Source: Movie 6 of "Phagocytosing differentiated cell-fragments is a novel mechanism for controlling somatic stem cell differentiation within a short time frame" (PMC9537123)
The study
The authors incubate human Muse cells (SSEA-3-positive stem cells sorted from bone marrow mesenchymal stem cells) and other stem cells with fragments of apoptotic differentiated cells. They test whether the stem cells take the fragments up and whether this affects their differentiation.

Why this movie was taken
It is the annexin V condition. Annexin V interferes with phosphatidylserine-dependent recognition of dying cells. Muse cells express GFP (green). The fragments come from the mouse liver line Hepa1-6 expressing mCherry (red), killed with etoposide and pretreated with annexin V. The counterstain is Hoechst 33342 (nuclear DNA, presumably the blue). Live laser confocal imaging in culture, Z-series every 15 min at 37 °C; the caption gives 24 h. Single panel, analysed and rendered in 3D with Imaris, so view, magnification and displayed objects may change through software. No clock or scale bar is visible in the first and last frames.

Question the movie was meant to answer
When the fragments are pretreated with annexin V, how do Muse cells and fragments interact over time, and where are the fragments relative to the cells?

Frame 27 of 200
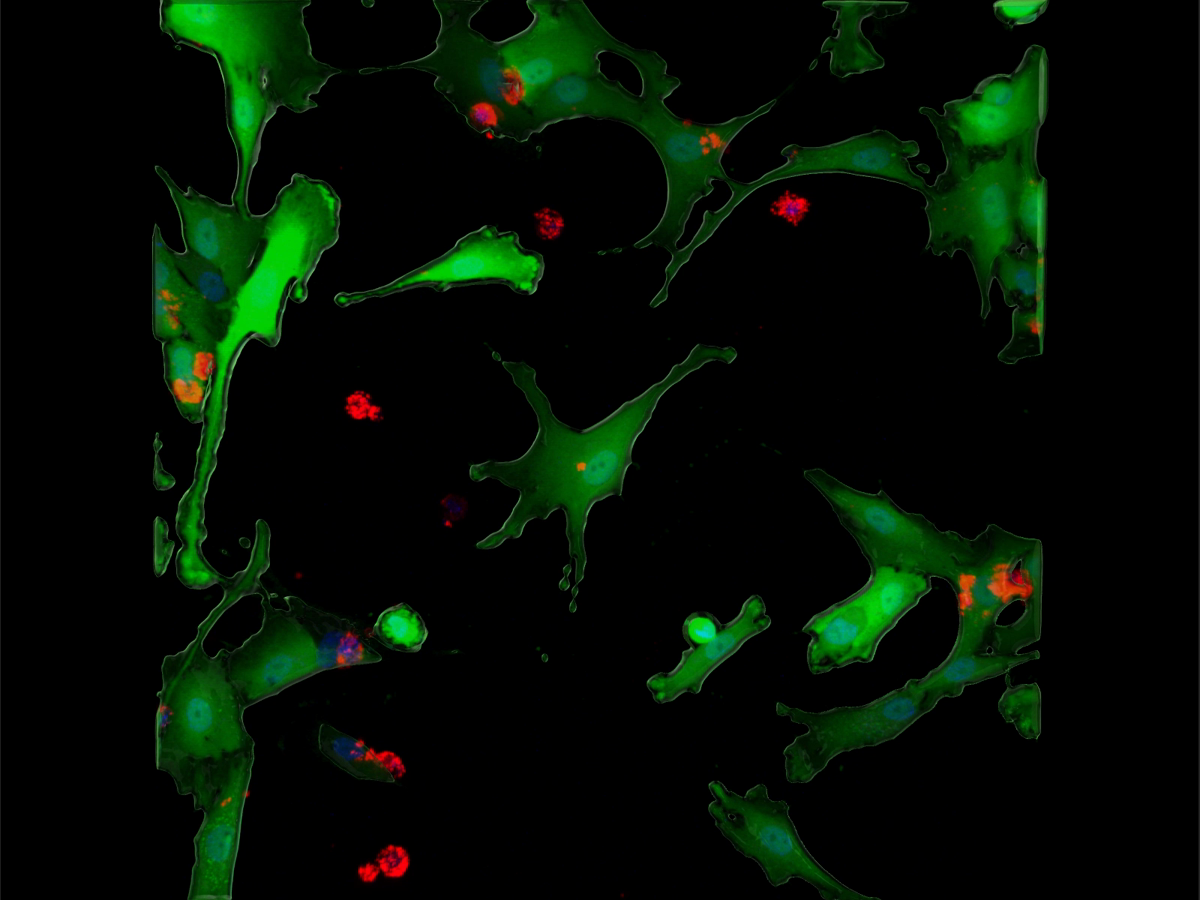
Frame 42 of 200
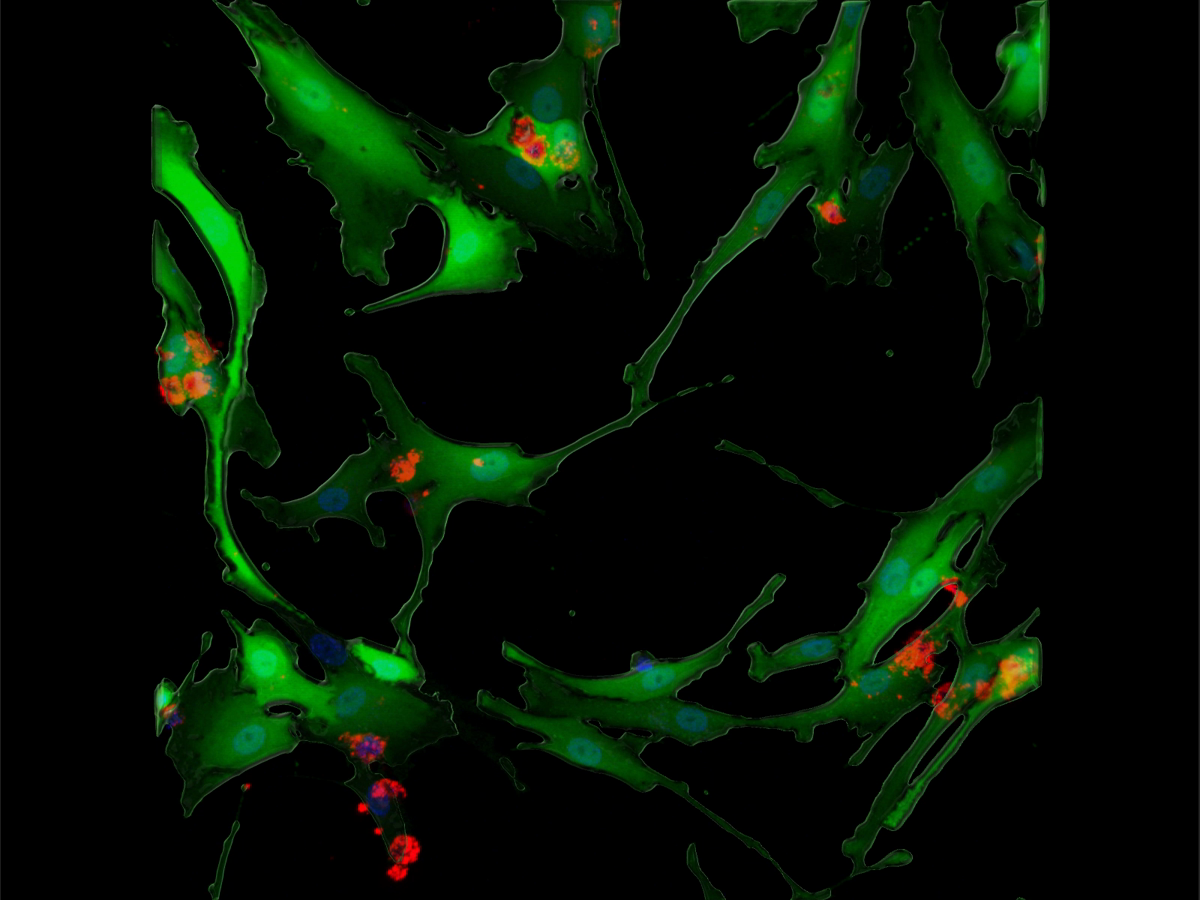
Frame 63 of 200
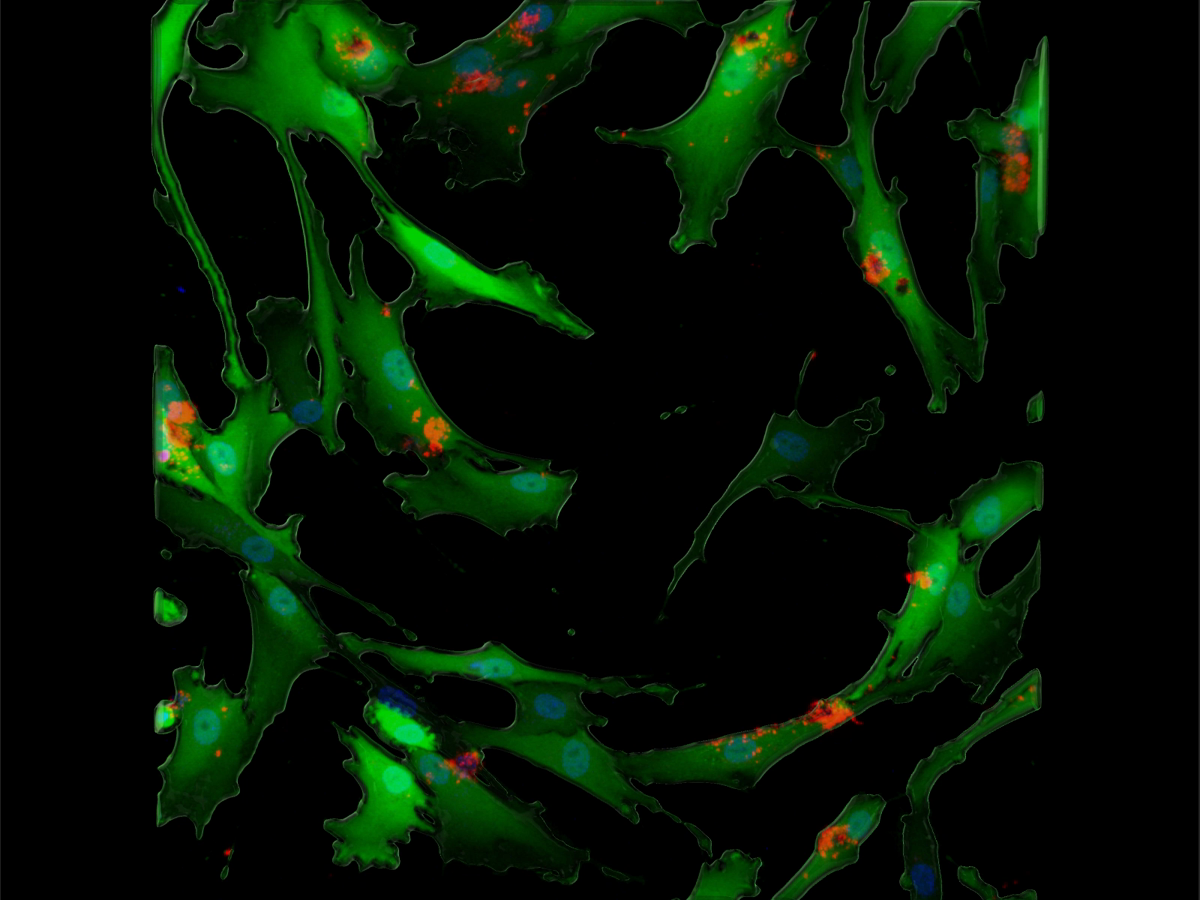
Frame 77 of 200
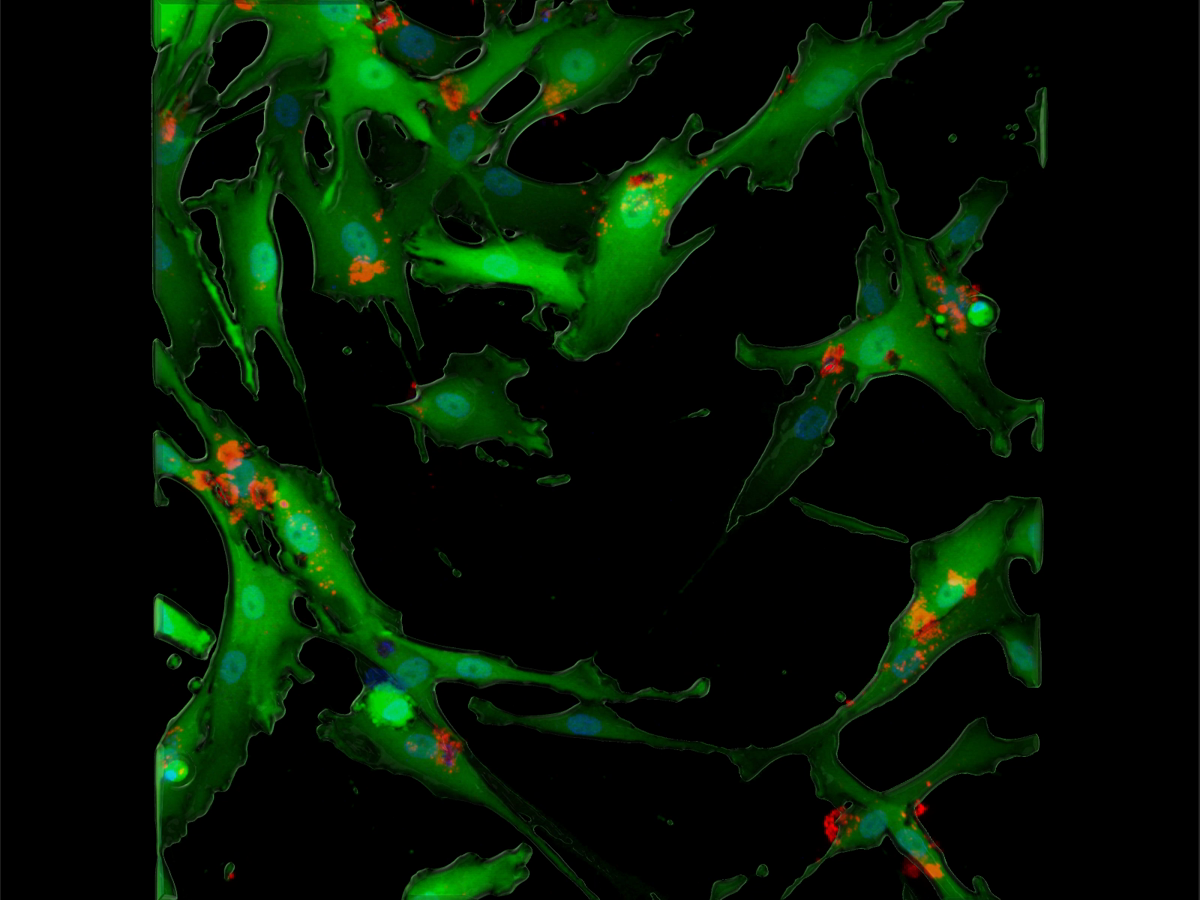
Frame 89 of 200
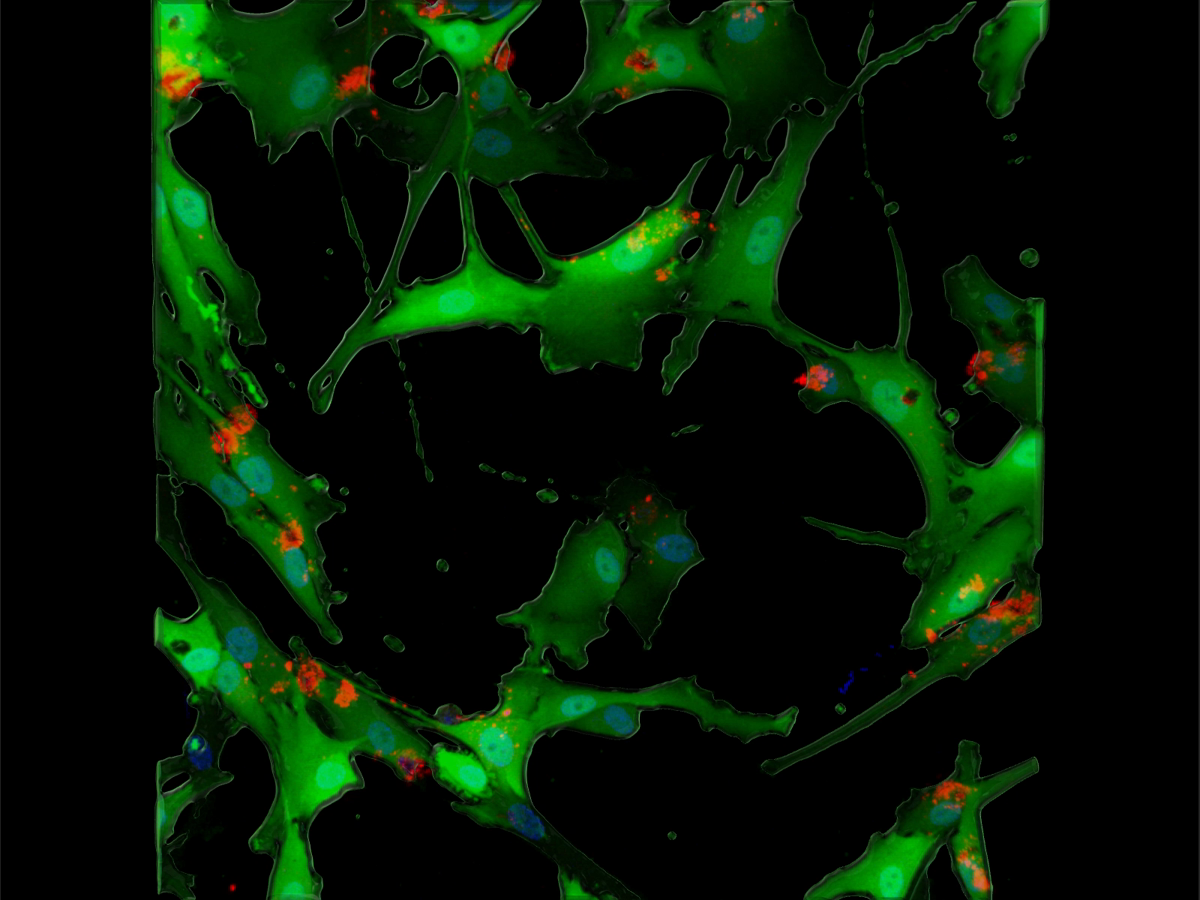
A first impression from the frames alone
Annexin V-pretreated fragments are still captured and carried once a Muse cell reaches them. Seen: most mCherry lies outside cells at the start. By frame 42 nearly every isolated fragment in the interior has been reached by a Muse cell, and many then travel with a cell for hours. The notes measured mCherry over Muse cells as about 18% at the start and 96-98% from frame 63. Known: annexin V masks exposed phosphatidylserine, a main engulfment signal. Inference: masking leaves encounter and adhesion largely intact, so any block would act at engulfment or retention. Incomplete masking, later phosphatidylserine exposure or other receptors could explain the binding.

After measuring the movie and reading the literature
Annexin V-treated dead-cell pieces still get picked up
In one movie, all five tracked stationary dead-cell pieces treated with annexin V were reached by stem cells and at least four were carried away, although the paper reports that such pieces are rarely eaten; whether they sat on or inside the cells cannot be seen.

What cannot be shown comes first. The movie is a projection, so a piece on a cell and a piece inside it look alike; there is one annexin V movie; residual phosphatidylserine was not measured; there are no inert beads. The step that annexin V blocks is therefore untested here.

What is seen is clear. Muse cells reached 5 of 5 automatically tracked stationary fragments, and 4 of 5 sites were then empty or nearly so; the fifth was covered by other red. By eye all five move onto cells, one of them a very dim cell that leaves the field about 2 h later. One piece is carried for 12 h. Red lying over green rises from 0.20 to 0.97-0.99 by frames 61-67, against 0.34-0.38 when the cell mask is shifted. Fragments on the dish move 1.3 px per time point, those on cells 9.8 px.

In the untreated Movie 2, 6 of 6 stationary fragments were reached and 5 of 6 sites emptied or nearly so. Pickup is thus not visibly lost with annexin V, but 5 against 6 cannot exclude a sizeable fall, and speed cannot be compared. My coupling test gave r=0.55 in both movies, yet pieces scored off cells also gave 0.33 and 0.43 with wide, overlapping intervals. I no longer use it to claim equally firm holding. Most on-cell tracks are short (median 1.5 h).

The paper reports that uptake falls to 14%. Attachment without uptake would reconcile this with the movie, but so would partial masking, since bridging proteins can still bind annexin V-positive dead cells, or passive sweeping. Fig. 7A, with almost no mouse DNA in sorted annexin V cells, supports little uptake and also argues against much attached material surviving collection. Scattered perinuclear spots suggest some ingestion. The final time point, which feeds the surface-masked view, is suddenly dimmer in red (24% in the top 5,000 pixels, green unchanged); the cause is unknown, and it weakens that single view only.

Fig. 6C already shows this finding's star-shaped cell carrying a piece until it leaves by 18 h. The paper calls it release to the extracellular space; here it seems to pass to a dim neighbour (one case). Separable tethering and engulfment are established (PMC4669813), and contact recognition surviving annexin V is published for immune signalling (PMC9234239). What remains is a small counted example in Muse cells: a new case of a known kind, with mechanism open.

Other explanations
1. Incomplete or declining masking (40%). For: 1 ug/ml annexin V for 8 h in the stated protocols; phagocytosis reduced, not abolished; published data show Gas6 and Protein S still bind annexin V-positive dead cells. Against: strong loss of mouse DNA, Hnf4a and differentiation, and medium with annexin V was renewed every 8 h in the DNA assay. Not measured in the movie.
2. Non-specific sticking or sweeping by crawling cells (30%). For: no bead control; pieces stick to the dish first. Against: cells draw pieces in and keep them near the nucleus. Not excluded.
3. Substantial real uptake under-counted by the masked view (25%). For: scattered spots; nuclei with any red within 70 px are 57% at 5 h and 79% at 20 h, against 13.6% and 14.0% published; red at the final time point is 24% lower in the top 5,000 pixels while green is unchanged. Against: my count is 2-D proximity and crowding inflates it; Movie 2 gives 72% and 90%. DNA data oppose it.
4. Chance overlap from crowding (under 3%): against, shift test and directly seen pickups.
5. Drift or duplicate frames (under 3%): against, off-cell pieces nearly still.
Rivals 1-3 can coexist, so figures do not sum to 100%.

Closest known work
PMC9537123 (source, opened): same movie; Fig. 6C shows one carried piece. Nearest of all. Left as new: a count of pickups and overlap with a comparison movie.
PMC4669813 (passages opened): Mer-mediated tethering and engulfment are separable by kinase activity; annexin V does not reduce Gas6 or Protein S binding. Same concept; macrophages, no carriage.
PMC9234239 (passages opened): contact-dependent immune signalling by dead cells is unaffected by annexin V. Same idea of recognition surviving masking; different read-out, no attachment measure.
PMC3728300 (passages opened): CD14 tethers dead cells on non-professional phagocytes; no annexin block of attachment found.
PMC4669715 (passages opened): tethering receptors secure dead cells; membrane-anchored annexin A5 promotes binding, the opposite manipulation.
PMC6396166 (passages opened): annexin V lowers macrophage uptake; attachment not separated in the passages.
PMC10349065 (search abstract only): stromal cells engulf dead cells.

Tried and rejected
Fragment-nucleus coupling as proof of attachment: dropped as decisive after the off-cell control also correlated (r=0.33 and 0.43). Capture rates or speed by condition: 5 and 6 sites are too few, and Movie 2 already starts at 0.78 overlap. Brightness between movies: not compared, dose and display differ. Small-spot rise as proof of breakdown: not used, since it occurs in both movies and cell numbers grow. 'Almost every stem cell catches': withdrawn, because fragments and not cells were counted.

